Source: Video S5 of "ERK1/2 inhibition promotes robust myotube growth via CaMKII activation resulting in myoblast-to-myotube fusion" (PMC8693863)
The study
The authors treat cultured primary mouse myoblasts (mononucleated muscle precursor cells) with SCH772984, a selective ERK1/2 inhibitor, and study what this does to differentiation and to cell-cell fusion, which makes multinucleated myotubes.

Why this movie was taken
Calcium has long been implicated in myoblast fusion, so the authors filmed it live in inhibitor-treated cultures. The myoblasts come from leg muscle of mice carrying a Cre-dependent GCaMP6s calcium reporter (Pax7-CreERT; tamoxifen given in culture). There is one panel and one channel: GCaMP6s intensity in false colour, from black/purple (low) to orange and pale yellow (high), on a 0-255 scale. There is no separate nuclear or membrane marker. 40x objective, one frame per minute; the printed clock is hh:mm and runs from 00:00 to 06:42. The delay between adding the inhibitor and clock zero is not stated for this movie. Scale bar 10 µm. Brightness and contrast were adjusted linearly.

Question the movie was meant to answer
Does the calcium signal change over time in these cultures, in which cells, and how do any changes relate in time to any fusion events?

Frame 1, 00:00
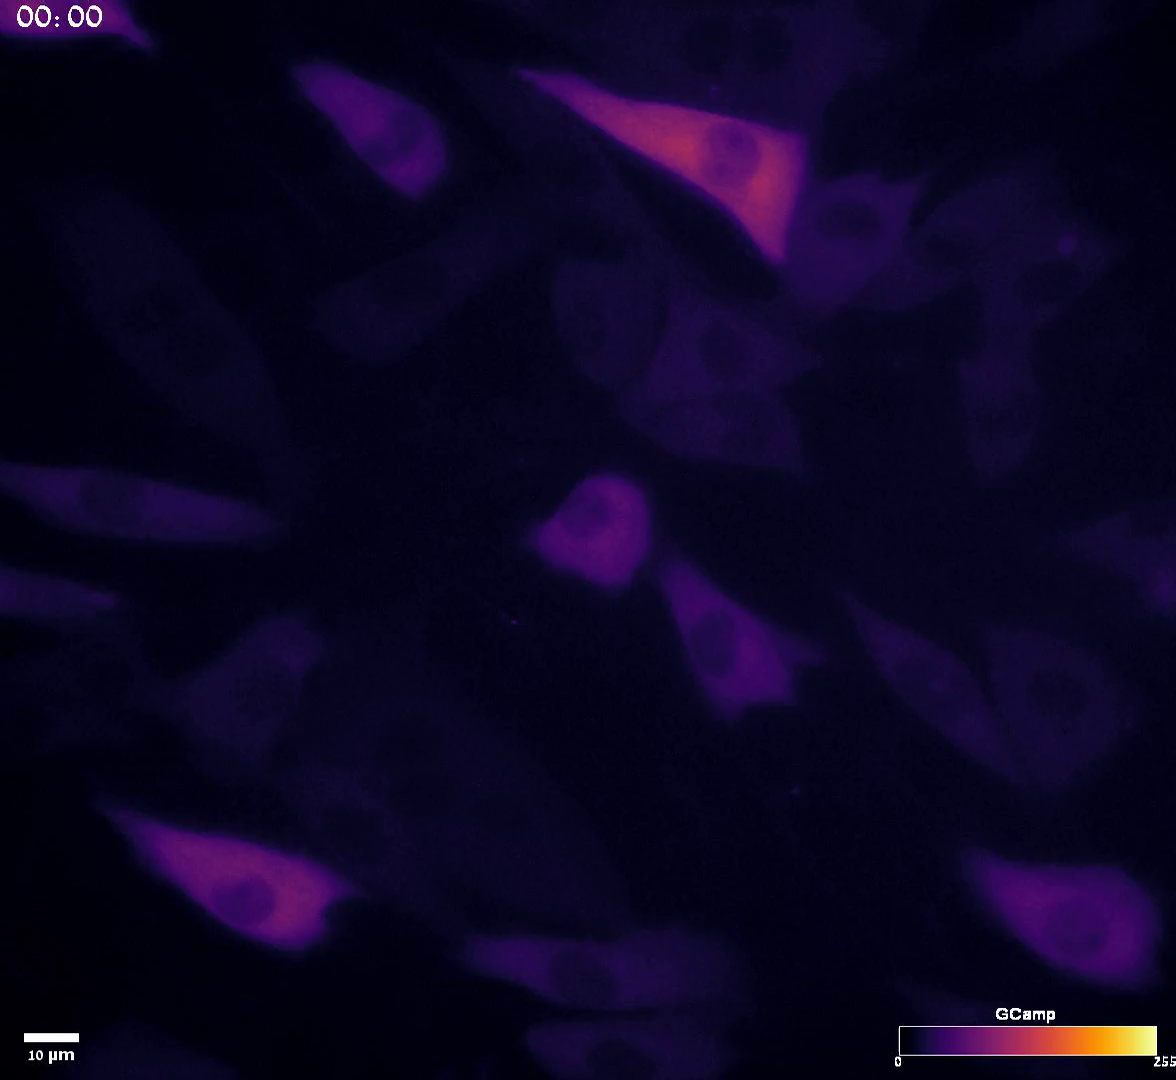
These are primary myoblasts, mononucleated muscle precursors that normally leave the cell cycle, differentiate, then adhere and merge their membranes into multinucleated myotubes. In other work, ERK1/2 signalling keeps myoblasts proliferating and holds back differentiation, so SCH772984 should release that brake; fusion itself needs Myomaker and Myomixer. Calcium released from the ER/SR or entering from outside can act through calmodulin effectors such as CaMKII and calcineurin. GCaMP6s brightens when it binds calcium, so the movie asks whether calcium rises in particular cells before, during or after they join.

At the start the culture looks quiet and mostly unfused: spindle-shaped or angular cells, most with one nucleus, visible as a dim oval because the sensor is largely cytoplasmic. A pair of nuclei in a faint area at the upper edge could be one binucleated cell or two overlapping cells. Signal is low to moderate and even within each cytoplasm, with no local hot spot. Cells differ greatly, but a single-wavelength sensor cannot separate resting calcium from reporter expression or cell thickness; only changes over time will. The brightest cell abuts a dim neighbour with a sharp step between them, suggesting their cytoplasms are still separate, since fusion should let the sensor mix.

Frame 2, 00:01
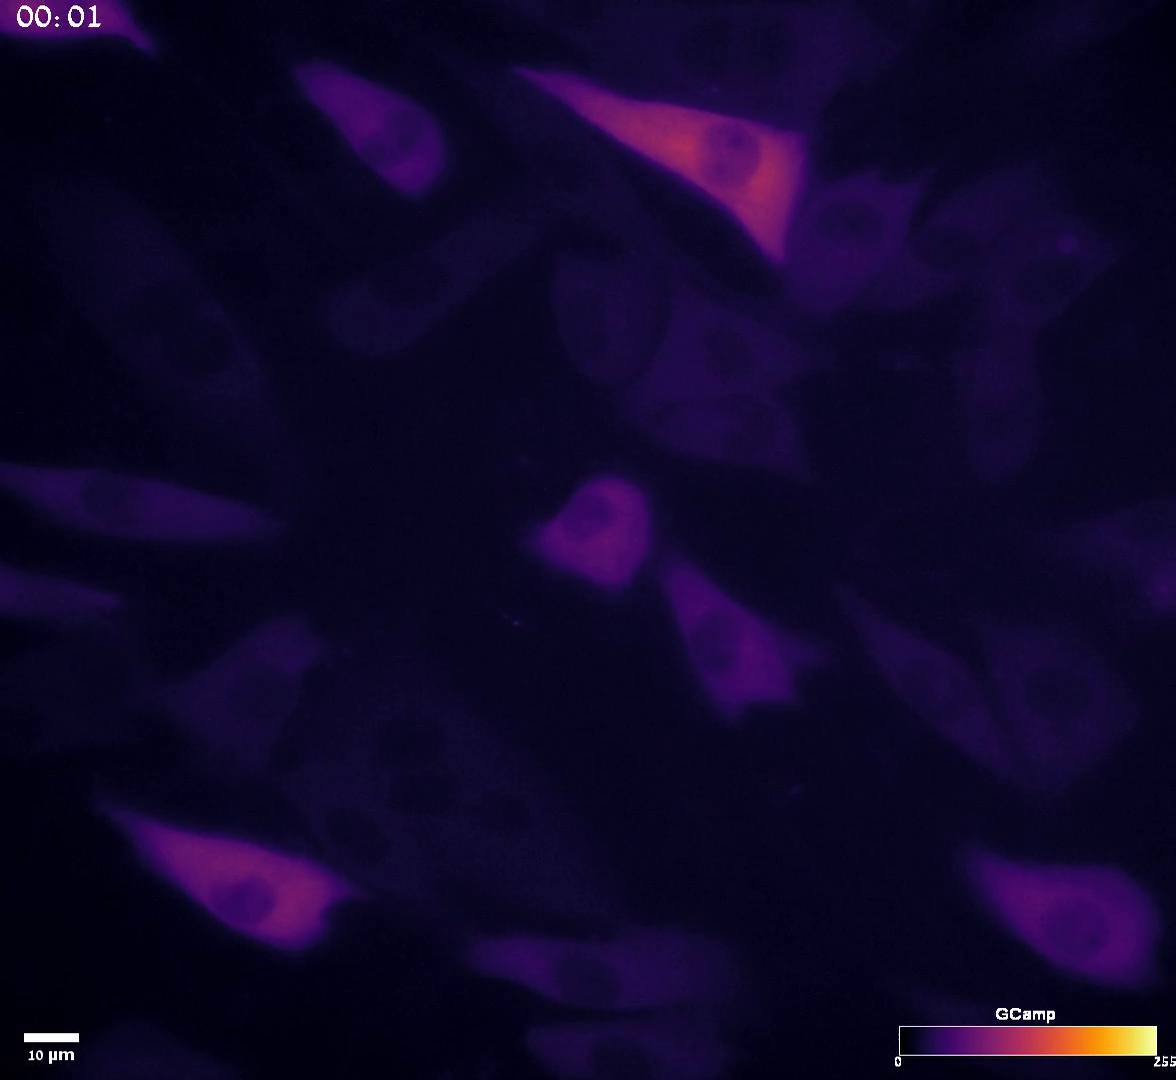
The myoblasts hold their calcium steady over this minute: no cell flashes, no wave passes between neighbours, and no boundary is lost. The brightest cell keeps its level and its sharp step against the dim cell beside it, so their cytoplasms still appear separate. One quiet minute is weak evidence, because calcium transients in other cells often last only seconds and could fall between frames.

The earlier description of the culture as mostly single-nucleus cells needs a caveat. In the broad, faint area in the lower middle, three or four dark ovals, probably nuclei, are now easier to make out within one dim expanse. This may be a myotube that had already fused before filming, or several thin overlapping cells; without a membrane marker I cannot tell. The ovals probably became clearer through a slight focus change, since nuclei could not gather there in a minute, so this is not a new fusion.

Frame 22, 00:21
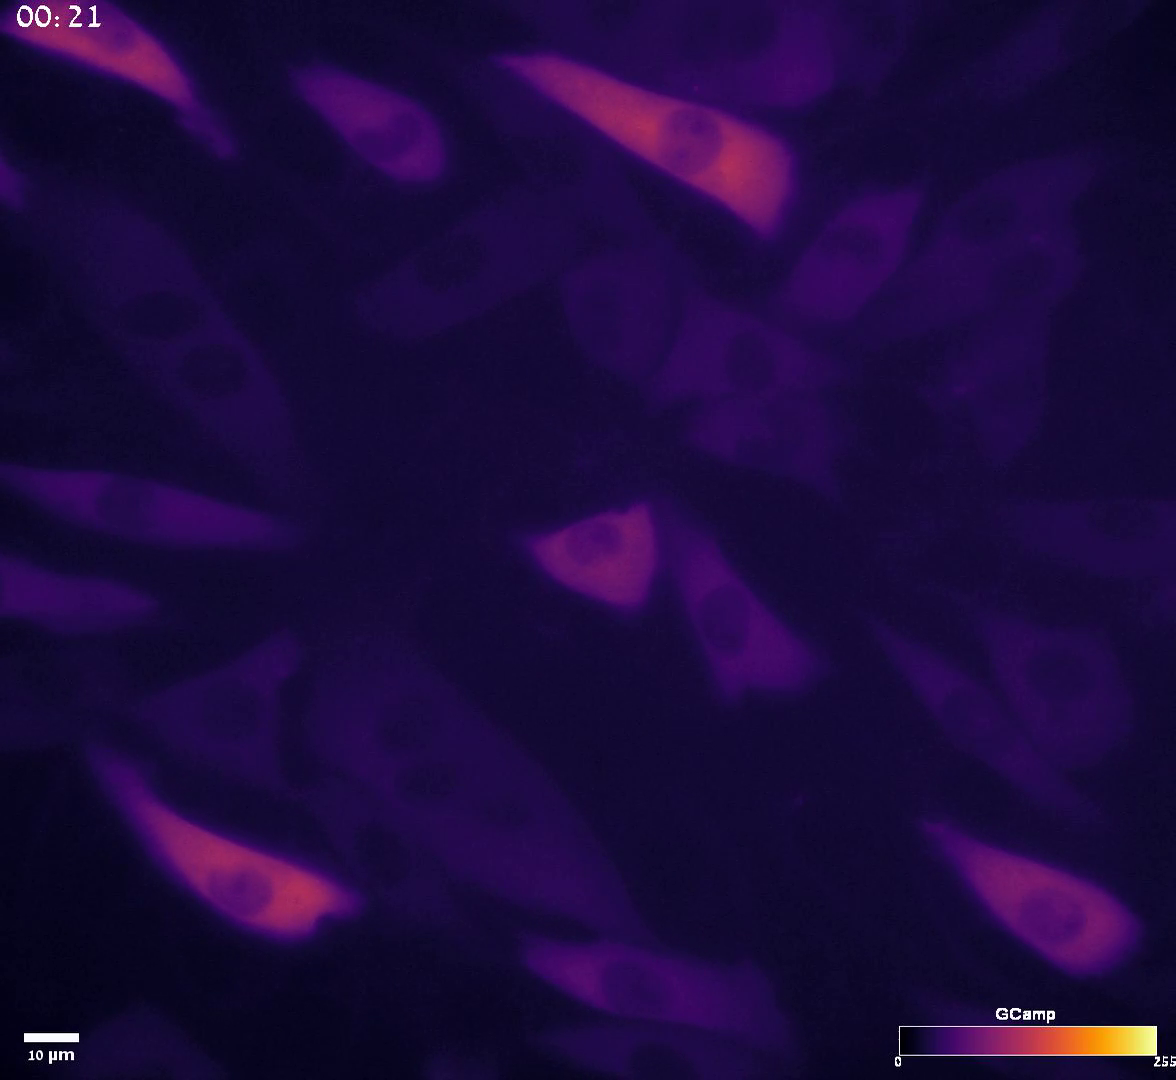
The myoblasts are moving and reshaping more than they are signalling: over these 20 minutes I see no calcium flash, no wave between cells and no fusion. The brightest cell draws back from its dim neighbour, which narrows into a spindle, and a gap opens where they touched. That supports the earlier reading of two separate cytoplasms, and shows that contact alone does not commit cells to fuse. The rounded central cell spreads into a triangle while the cell beside it extends alongside; each keeps its own signal level. Such shape changes probably reflect actin-driven protrusion and retraction as cells crawl and test contacts.

Many cells brighten gradually, but the cell-free areas brighten too, so much of this is probably background or focus drift rather than a shared calcium rise.

The long, faint cell on the left now shows two nuclei within one outline, so it is probably binucleated, perhaps from a fusion before filming.

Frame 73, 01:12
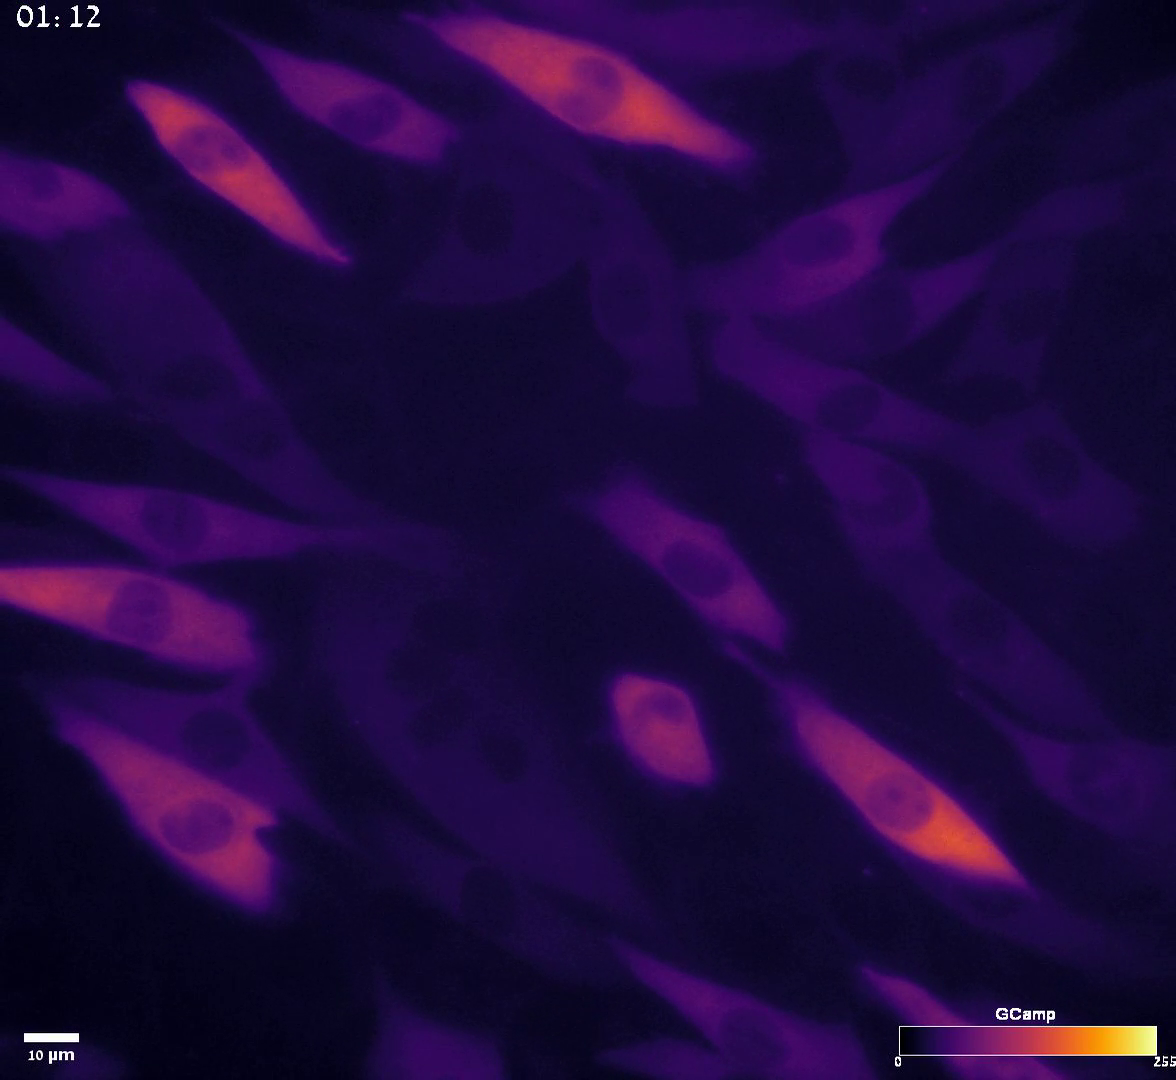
One myoblast at the lower right now shows a gradual, cell-specific GCaMP6s rise, mostly between 00:21 and about 00:55, then stays high. Nearby cell-free areas do not brighten to match, so shared drift cannot explain it. The cell is also crawling inward by roughly 35 µm, narrowing into a spindle, and is brightest behind its nucleus. Migrating cells, myoblasts included, often hold more calcium toward the rear (PMC7593626), but a thicker cell body would look similar. The lower-left cell dims as it spreads, so shape probably accounts for part of both changes.

A faster kind of signal appears too: at 01:08 the bright cell at the upper edge flares by about a third at one end and is back down a minute later, too fast for reshaping. Calcium events here can therefore be as short as one frame.

No clear fusion accompanies either change. The brightening cell sends a thin process to its dimmer central neighbour, yet their levels stay distinct. The two central cells separate, again without mixing sensor. Dim cells on the right line up end to end; their similar signals would hide any mixing.

The long faint cell on the left keeps its two nuclei together as they move, supporting the binucleated reading.

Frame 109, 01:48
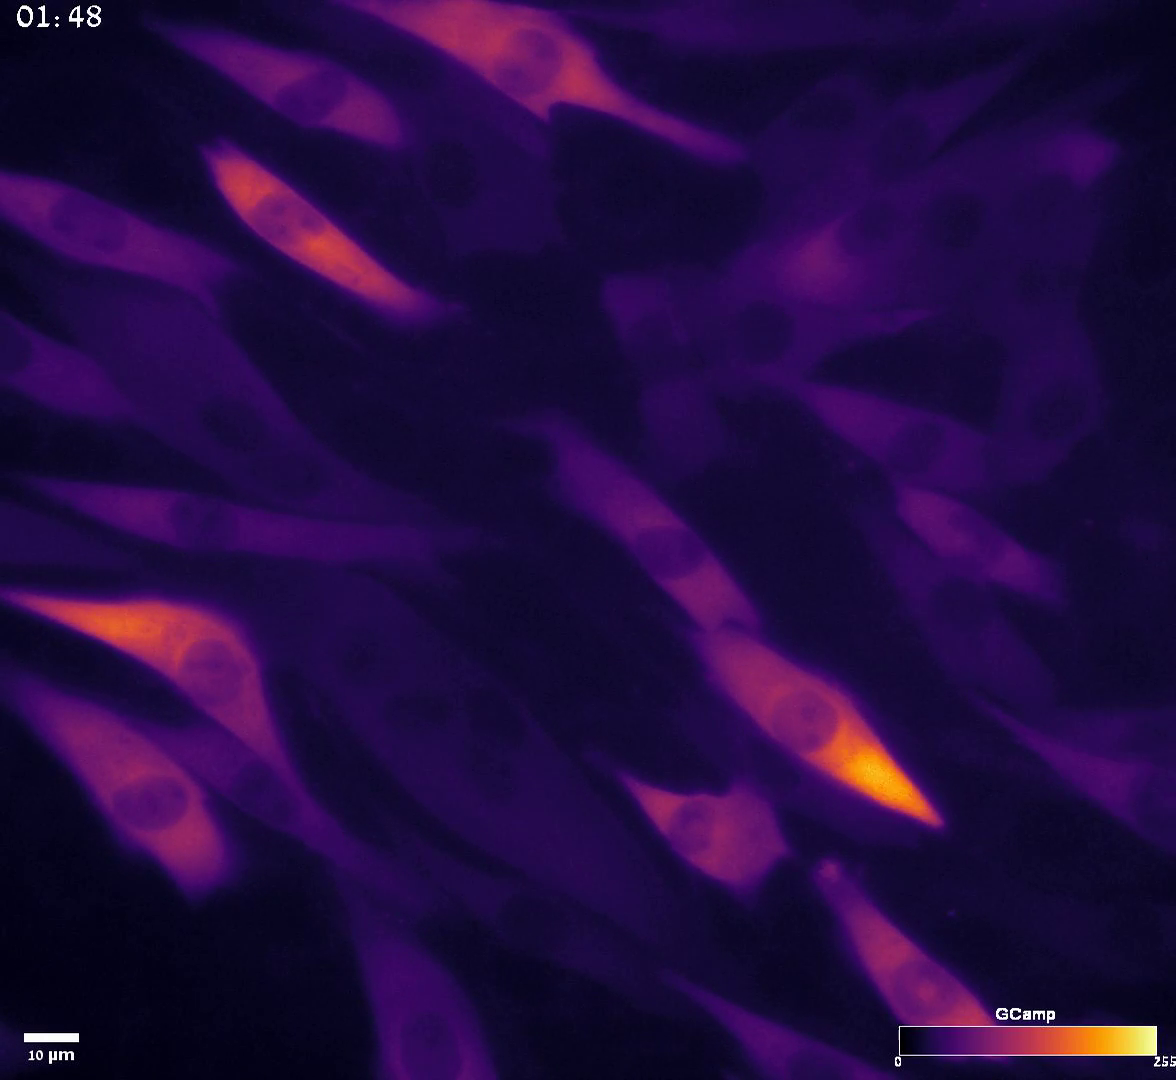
Two dim myoblasts at the upper right fuse. Between 01:19 and 01:22 a nearly unlabelled cell fills with GCaMP6s within about two minutes while its brighter neighbour loses some signal and the edge between them disappears, as expected if a membrane pore lets the sensor mix. Their two nuclei then draw together, from about 29 to 16 µm apart by 01:48, inside one continuous cytoplasm; other spreading cells overlap its margins. The brighter partner's signal is flat for the ten minutes before, so I see no preceding calcium surge, although a transient shorter than a minute could be missed.

The highest signal lies elsewhere. The crawling myoblast at the lower right brightens further behind its nucleus until about 01:30, then stays high, while its front does not. A cell on the left brightens in its tail too. Rear calcium could drive myosin contraction and tail retraction, though cytoplasm bunching into a thicker rear would look similar. The lower-right cell now presses against its central neighbour, yet a thin boundary and their different levels persist, so high signal and contact have not yet produced visible fusion here.

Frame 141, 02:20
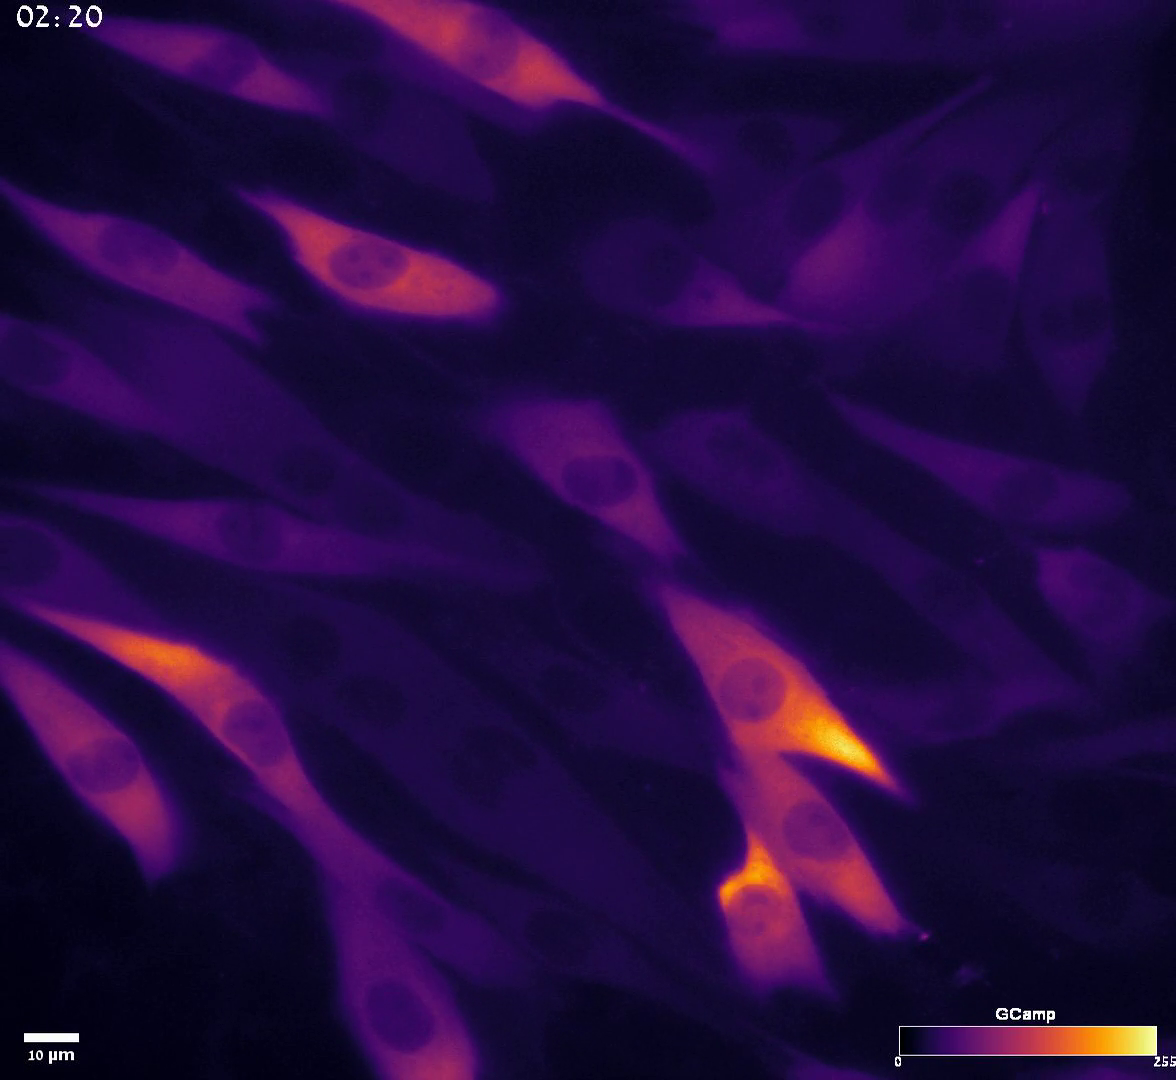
A second myoblast at the lower right now fires brief local calcium transients. The angular cell meets a newcomer crawling in beside it at about 01:53, then pulls in its side process and rounds up. It turns away, and a bright cap flares behind its nucleus at 02:14, is gone a minute later, and flares again at 02:20. These flashes are far faster than the first cell's gradual rise and again sit at the apparent rear. Retraction thickens the cytoplasm there, but thickness cannot come and go within a minute, so this is probably calcium, fitting a role in myosin contraction.

The first bright cell's rear rises and falls within minutes, dipping around 02:02 and 02:12 and reaching its highest level yet at 02:20. The newcomer slides up against this cell, but their signals remain unequal, so I see no convincing cytoplasmic mixing.

The fusion at the upper right holds: the two nuclei stay side by side in one cytoplasm, with a brighter zone to one side of them. The separately outlined cells now appearing around it are neighbours that had overlapped the fused cell, each with its own nucleus and level.

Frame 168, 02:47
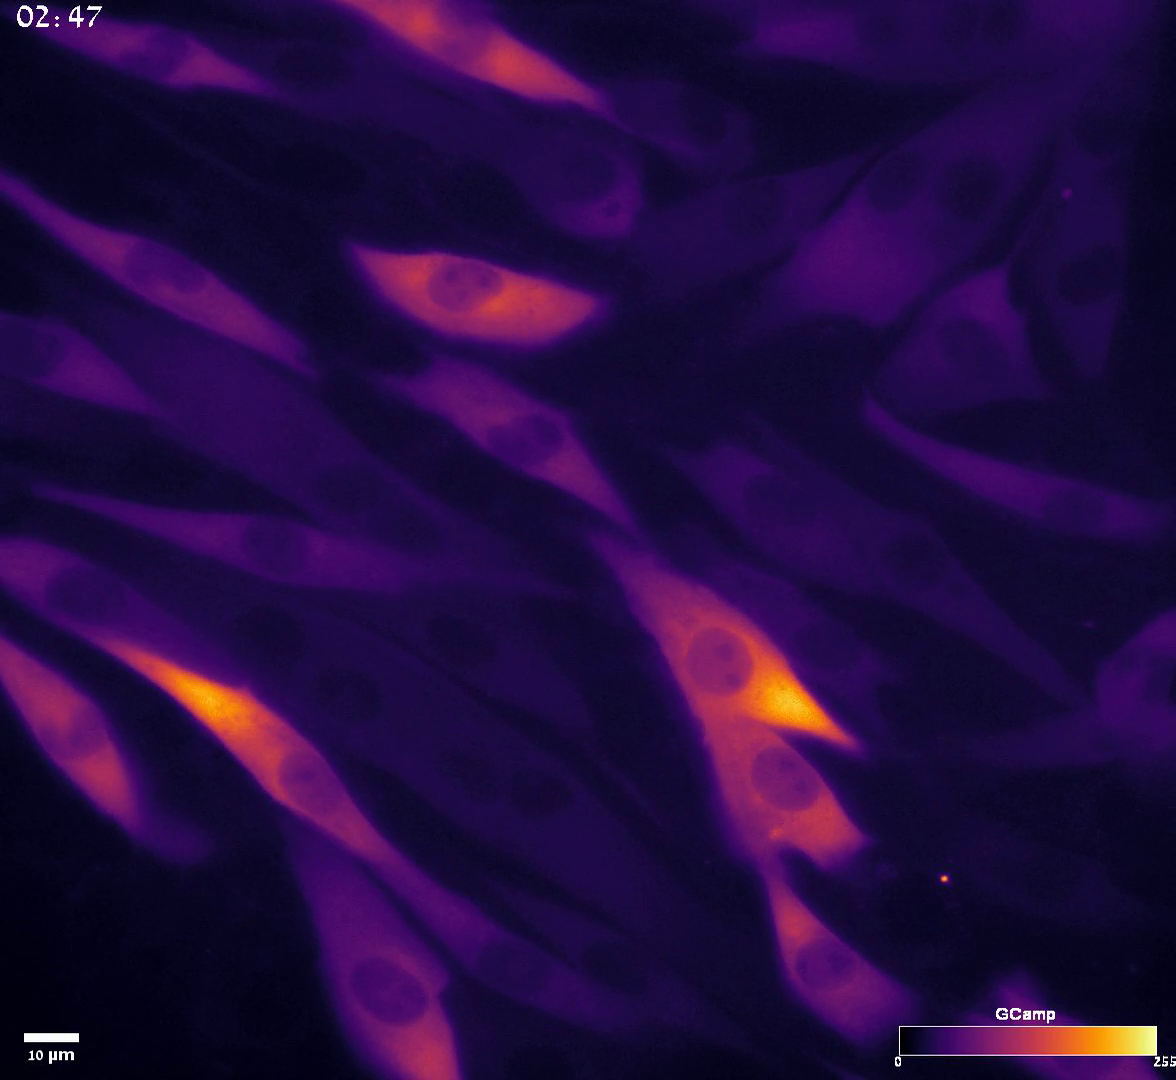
The second cell's calcium rises prove to be repeated one- to two-minute transients. The cap of 02:20 is gone by 02:21 and returns at 02:27 and about 02:33, while the cell's blunt shape hardly changes, so thickness alone cannot explain it. The cell then crawls away, drawing its rear into a tapering tail with a weaker, fluctuating signal. That order fits calcium triggering rear contraction, but does not prove it.

The first bright cell's rear also rises and falls between samples about five minutes apart, peaking near 02:38 with its wedge shape largely kept. The left cell's tail brightens as it advances, yet the upper central cell glides about 18 µm without a hot rear, so migration does not require one.

The first cell and the newcomer stay pressed together, and their boundary is harder to see. Fusion is possible, but the newcomer remains dimmer than the first cell's rear, and that rear was already brighter than the rest of its own cell, so this cannot settle it.

